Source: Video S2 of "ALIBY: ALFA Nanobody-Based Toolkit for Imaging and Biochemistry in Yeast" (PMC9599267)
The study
The authors build plasmids for budding yeast (Saccharomyces cerevisiae) that add the short ALFA tag to the C terminus of a protein at its own genomic locus, and that express a nanobody against the tag (NbALFA) joined by a linker to the fluorescent protein mNeonGreen. They test the system for live imaging and biochemistry.

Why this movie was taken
It is one of the time-lapse tests of the system, paired with a movie of conventionally GFP-tagged Bud4. Living cells carry ALFA-tagged Bud4, an anillin-like bud site selection protein, and express NbALFA-mNeonGreen from the TEF1 promoter. Left: Bud4-ALFA bound by the nanobody (green; unbound nanobody can also give diffuse signal). Middle: Cdc3-mCherry (red), used as bud neck and cell cycle marker. Right: merge. Laser scanning confocal, 7 z-slices 0.5 µm apart, one time point per minute; the printed clock runs from 0 to 100 min. Cells grown in synthetic complete medium at 30°C. Scale bar 5 µm.

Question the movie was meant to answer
Where is the Bud4-ALFA signal over time relative to Cdc3-mCherry, and how do its distribution and intensity change, if at all?

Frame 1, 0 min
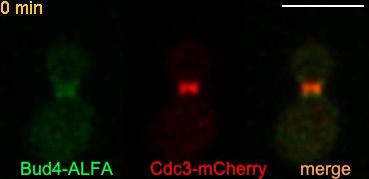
A budding yeast cell builds its daughter through a narrow neck, which it reinforces with a collar of septin filaments. Cdc3-mCherry is one subunit of that collar. In other work, septins assemble at the bud site in G1, mature into an hourglass as the bud grows, and are remodelled into two rings around cytokinesis. The anillin-like protein Bud4 joins the hourglass later, after S/G2, stabilises septins through the hourglass-to-double-ring transition [PMC8656427], and helps mark the old division site for axial budding. Here Bud4 is seen indirectly: the constitutively expressed nanobody-mNeonGreen binds its ALFA tag, so neck signal reports Bud4, while the cytoplasmic haze could mix unbound nanobody, soluble Bud4 and autofluorescence. The experiment asks whether this pair reports when and where Bud4 gathers relative to the septins.

The cell is now between bud emergence and cytokinesis: it carries a sizeable bud, about two-thirds the mother's diameter, and Cdc3 forms one compact, waisted band, an hourglass that has not split. Bud4 is already at the neck, overlapping Cdc3, but only modestly above the haze filling mother and bud. That suggests recruitment is still at an early stage, though the haze lowers the contrast. Without a nuclear or spindle marker, the exact mitotic stage is a guess.

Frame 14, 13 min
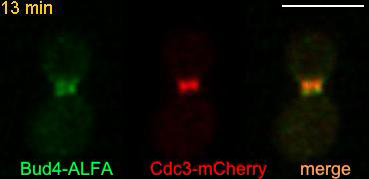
The cell is loading Bud4 onto a septin collar that is already built. Bud4 at the neck brightens steadily from the first minutes and has about doubled by 13 min, while Cdc3 keeps roughly the same brightness and its unsplit hourglass shape. The Bud4 gain is therefore not simply more septin offering more sites. More likely, newly made Bud4 is binding, since in other work Bud4 expression rises toward mitosis, or existing Bud4 is gaining affinity for septins through cell-cycle phosphorylation. The cytoplasmic haze does not rise with the neck and dims slightly, which fits nanobody being drawn onto Bud4, though bleaching or dilution by growth could do the same.

Bud4 now stands out at both edges of the neck and reaches slightly beyond Cdc3 on the mother side. That may be real outer-edge enrichment, but a small offset between channels could mimic it. The bud has enlarged modestly, so the cell is still growing its daughter and the collar shows no sign yet of the double-ring transition.

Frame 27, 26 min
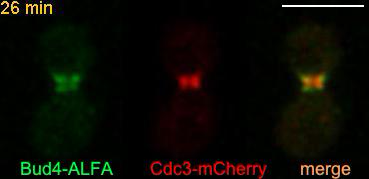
The cell is concentrating Bud4 toward the two rims of the septin collar while the collar itself stays whole. Bud4, a fairly broad patch at 13 min, resolves from about 15 min into paired bands some 0.45 µm apart, flaring toward mother and bud; the dip between them is shallow and not resolved in every frame. Neck Bud4 then gains only about a tenth, so redistribution, or selective loading at the rims, now outweighs bulk recruitment. The Bud4 bands now reach past Cdc3 on both the mother and bud sides, making the simple channel offset I raised earlier a less likely explanation.

Cdc3 remains a continuous hourglass: it broadens a little along the neck, but its total does not fall, so neither septin loss nor bleaching is evident. Its two bright lobes lie across the neck, as expected for opposite walls of a collar seen side-on, so they are not the double rings. Bud4 therefore takes up a two-band pattern before septins visibly split. In other work, immunogold electron microscopy places Bud4 specifically in the outer zones of the late hourglass, whose septins are stabilised while those in the middle are lost [PMC8656427]; it is probably being positioned for that here.

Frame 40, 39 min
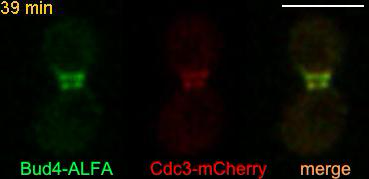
The cell is splitting its septin hourglass into two rings, the remodelling that in other work accompanies mitotic exit and the start of cytokinesis. Cdc3 stays a compact collar through 28 min, then at 29 to 30 min its peak falls by about 40 percent and its total by about a quarter. Mother-side and bud-side bands can first be told apart at about 30 to 32 min and are separate from 34 min onward. So abrupt a loss is not simple bleaching, and Bud4 staying bright argues against focus drift. Septins are probably leaving the collar, mainly its middle: other work reports a net loss of 20 to 30 percent at this step, with the remaining filaments rearranging from axial to circumferential [PMC8656427], which is not resolved here.

Bud4 rises slightly, by roughly 15 percent, and keeps its two bands, which Cdc3 now matches closely, so Bud4 rises relative to septin. Its paired pattern thus preceded the split by about 15 min and foreshadowed where septins would survive, consistent with Bud4 stabilising the outer zones, though timing alone cannot prove it. The gap should give the actomyosin ring and septum room to work; in other work, splitting precedes ring constriction by 4 to 5 min [PMC6193047]. Neither ring nor septum is labelled, so division itself remains unseen.

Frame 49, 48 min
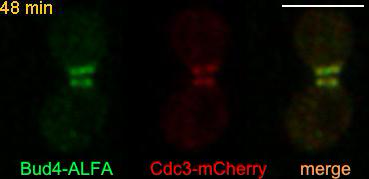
The cell is moving its two septin-Bud4 rings apart, so mother and daughter each now hold a distinct ring. Through about 44 min the bands stay close, with faint signal between them; from 45 to 46 min the gap clears, and by 48 min their spacing has grown from roughly 0.5 to 0.7 µm. Bud4 and Cdc3 separate together and neither clearly changes in brightness, so this is a change in spacing rather than renewed loading or the sharp septin loss seen around 30 min.

Neither ring clearly narrows, which fits septins flanking the division plane while a separate actomyosin ring constricts between them. Growth of the septum probably pushes the rings apart. At 48 min the bud-side ring tilts slightly relative to its partner, a first hint that the two halves may be loosening from each other; mother and bud shift sideways together at this moment, so the shift itself is not the bud moving alone. Cytokinesis is probably under way or just finished, but without a membrane or myosin marker its completion cannot be judged.

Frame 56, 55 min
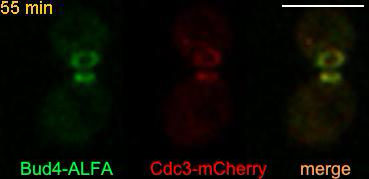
The daughter is probably tilting away from its mother, with each cell keeping its own septin-Bud4 ring. The bud-side ring starts to open abruptly at 49 min and by 51 to 52 min is a clear oval, while the mother-side ring stays nearly edge-on. Their centres move from roughly 0.7 to 1.1 µm apart. Such independent tilting suggests cytokinesis is complete and the shared wall is loosening. In other work, daughter-specific Ace2 drives expression of chitinase and glucanases that digest the septum from the daughter side; neither wall nor enzymes are visible here.

The oblique view shows that Bud4 forms a hollow ring about 1.7 µm across, with Cdc3 on the same circumference but fainter and patchier. Its open centre and undiminished width strengthen the view that this ring does not constrict with the actomyosin ring. Bud4 therefore outlasts the split on both sides. The bud-side Cdc3 looks dimmer, but a tilted ring spreads its signal, so disassembly cannot yet be inferred.

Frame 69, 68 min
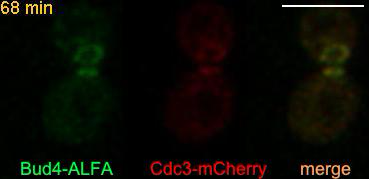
Mother and daughter are now dismantling their leftover division rings, gradually and without changing the rings' shape, and the mother is ahead. Bud4 on her ring falls by about half over the interval, against roughly a third on the daughter's. Cdc3 holds on the mother side until about 62 min, then weakens; on the bud side it drops modestly by about 61 min and then holds as a faint but still visible ring through 68 min. The mother-side ring has stayed edge-on throughout, so tilt cannot explain its loss. The Cdc3 haze in the cell bodies does not fall in parallel, which favours septin subunits leaving the rings over simple bleaching. Bleaching may still contribute, especially if ring proteins exchange slowly.

The bud-side ring keeps its 1.7 µm width and the two rings stay about 1.1 to 1.2 µm apart, so they thin out in place while the cells remain attached. In other work, old rings disassemble in G1 and their septins are reused, while residual Bud4 helps mark the axial site for the next bud. Bud4 still outlines both rings here, but no new septin patch is visible yet.

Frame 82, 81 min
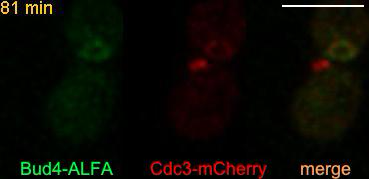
The mother is probably starting her next cell cycle by building a septin patch beside her old division site. Cdc3 gathers at one edge of the mother-side ring from about 70 to 72 min and condenses by 77 min into a bright, compact bar that persists. This adjacent placement is the axial pattern. In other work, Bud4 with Bud3 and Axl landmarks works with Rsr1 and Cdc42 to direct septins to such a site [PMC10617600]. Bud4 still marks the mother's old ring as the patch begins, falls sharply from 72 to 74 min, and is gone by about 79 min. The new septins carry no detectable Bud4, which supports its late arrival at necks. Recycled or new subunits could supply them. No bud is visible yet.

The daughter keeps her old ring: Bud4 on it dims only slightly and Cdc3 hardly changes, although her partner's ring has vanished. She starts no visible patch beside it, consistent with her longer G1.

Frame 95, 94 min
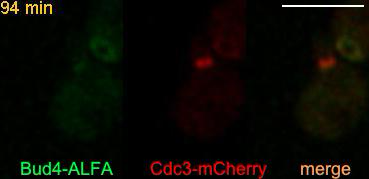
The mother is now growing her next bud through the new septin collar, and is probably starting to load Bud4 there. A faint cytoplasmic haze appears beyond Cdc3 from about 87 to 90 min and remains to 94 min, as expected for a small bud filling with cytoplasm. Cdc3 stays a bright, compact bar of similar intensity, so the collar seems largely assembled already. Bud4 is undetectable there until about 90 min; a small spot appears on its mother-side edge at 91 min, and by 94 min a weak signal overlaps the bar. Bud4 would then trail septin by about 20 min, in keeping with late recruitment. The signal is close to the haze, and free nanobody could hide earlier arrival.

The daughter shifts away and her old ring rotates, probably pushed by the emerging bud. Bud4 still outlines that ring, and Cdc3 remains on it as a weaker, patchy signal, so neither can be said to leave first. No new patch shows beside the ring, but part of her body now lies outside the imaged field, so a patch elsewhere could be missed.

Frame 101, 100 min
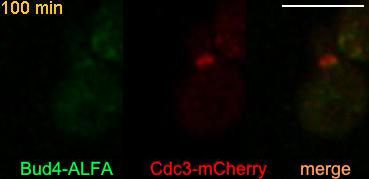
The mother is probably beginning to load Bud4 onto the new collar while her bud grows slowly. The weak Bud4 signal persists: it is clearest at 96 and from 98 to 100 min and dips at 95 and 97 min without falling back to the level before it appeared, so it is more likely real than noise. It hovers near the haze and does not climb steadily over these minutes. It sits mostly along the mother-side edge of Cdc3, perhaps because Bud4 prefers collar rims, though free nanobody in the mother could add signal there. Cdc3 stays bright and unsplit, its two lobes probably marking opposite walls of the collar. Septin thus again precedes Bud4.

The daughter keeps her old Bud4 ring until about 98 min; by 99 to 100 min it looks fainter and broken, from disassembly or further rotation. Her Cdc3 shows as weak spots on or near that ring, which could be its two sides seen obliquely, remnants or an early new patch. Part of her body lies outside the imaged field, so whether she has started a new site cannot be settled before the movie ends.

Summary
A budding yeast cell braces its mother-bud neck with a septin collar, then remodels that collar for division while Bud4 joins it late. At 0 min Cdc3 already formed an unsplit hourglass carrying little Bud4. Bud4 accumulated steadily, doubling by 13 min without a matching septin gain, and began to resolve into two bands at about 15 min. Cdc3 dropped sharply at 28 to 30 min and split into two bands between about 30 and 34 min, matching Bud4. The paired rings moved apart from about 45 min, and from 49 min the daughter's ring tilted open, suggesting that the cells had divided and were loosening. The old rings then dimmed without narrowing. From 70 to 72 min the mother built a new septin patch beside her old ring, the axial pattern, and a small bud emerged at about 87 to 90 min. The daughter, probably in a longer G1, kept her old ring and showed no clear patch, though part of her left the imaged field from about 80 min.

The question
Bud4 sits at the neck with Cdc3, but the two follow different schedules. Bud4 is weak on the mature hourglass (0 min), then brightens and forms bands at the collar's outer edges, reaching beyond Cdc3 (26 min). After septin loss and splitting, both share the double rings (39 to 55 min), with Bud4 now strong relative to Cdc3. Bud4 then fades, leaving the mother's ring by about 79 min and lasting longer in the daughter. The new septin patch lacks detectable Bud4 (81 min); a weak signal first shows at about 91 min and persists from 94 min. The movie answers location and relative change clearly for this one cell. It answers first arrival only partly, because cytoplasmic haze could mask low Bud4 levels.

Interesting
Bud4 forms two bands about 15 min before septins visibly split. In other work it occupies the outer zones of the hourglass and stabilises septins there [PMC8656427], so it may mark which septins will survive. I am fairly confident of the order here, though the early bands are shallow, but not of causation. Quantifying both profiles in many cells, and imaging Cdc3 in Bud4 mutants unable to bind septins, would test this.

The mother loses her old Bud4 ring by about 79 min, while the daughter keeps hers until about 98 min; the companion Bud4-GFP cell shows the same asymmetry. Ring removal may follow entry into the next cycle, or the mother's new site may take over shared components. I am moderately confident of the asymmetry; tilt affects brightness. Adding a G1 marker such as Whi5, and delaying Start in mothers, would separate these ideas.

Bud4 on the new collar stays faint here about 28 min after the septin patch forms, whereas in the Bud4-GFP cell it becomes plain within about 15 to 20 min. The two cells may simply cycle at different speeds, or the nanobody may report low Bud4 less well, for example if haze hides it. Confidence is low, with one cell per method. Timing Bud4 arrival against bud size in many cells of each strain, and varying nanobody expression, would test it.

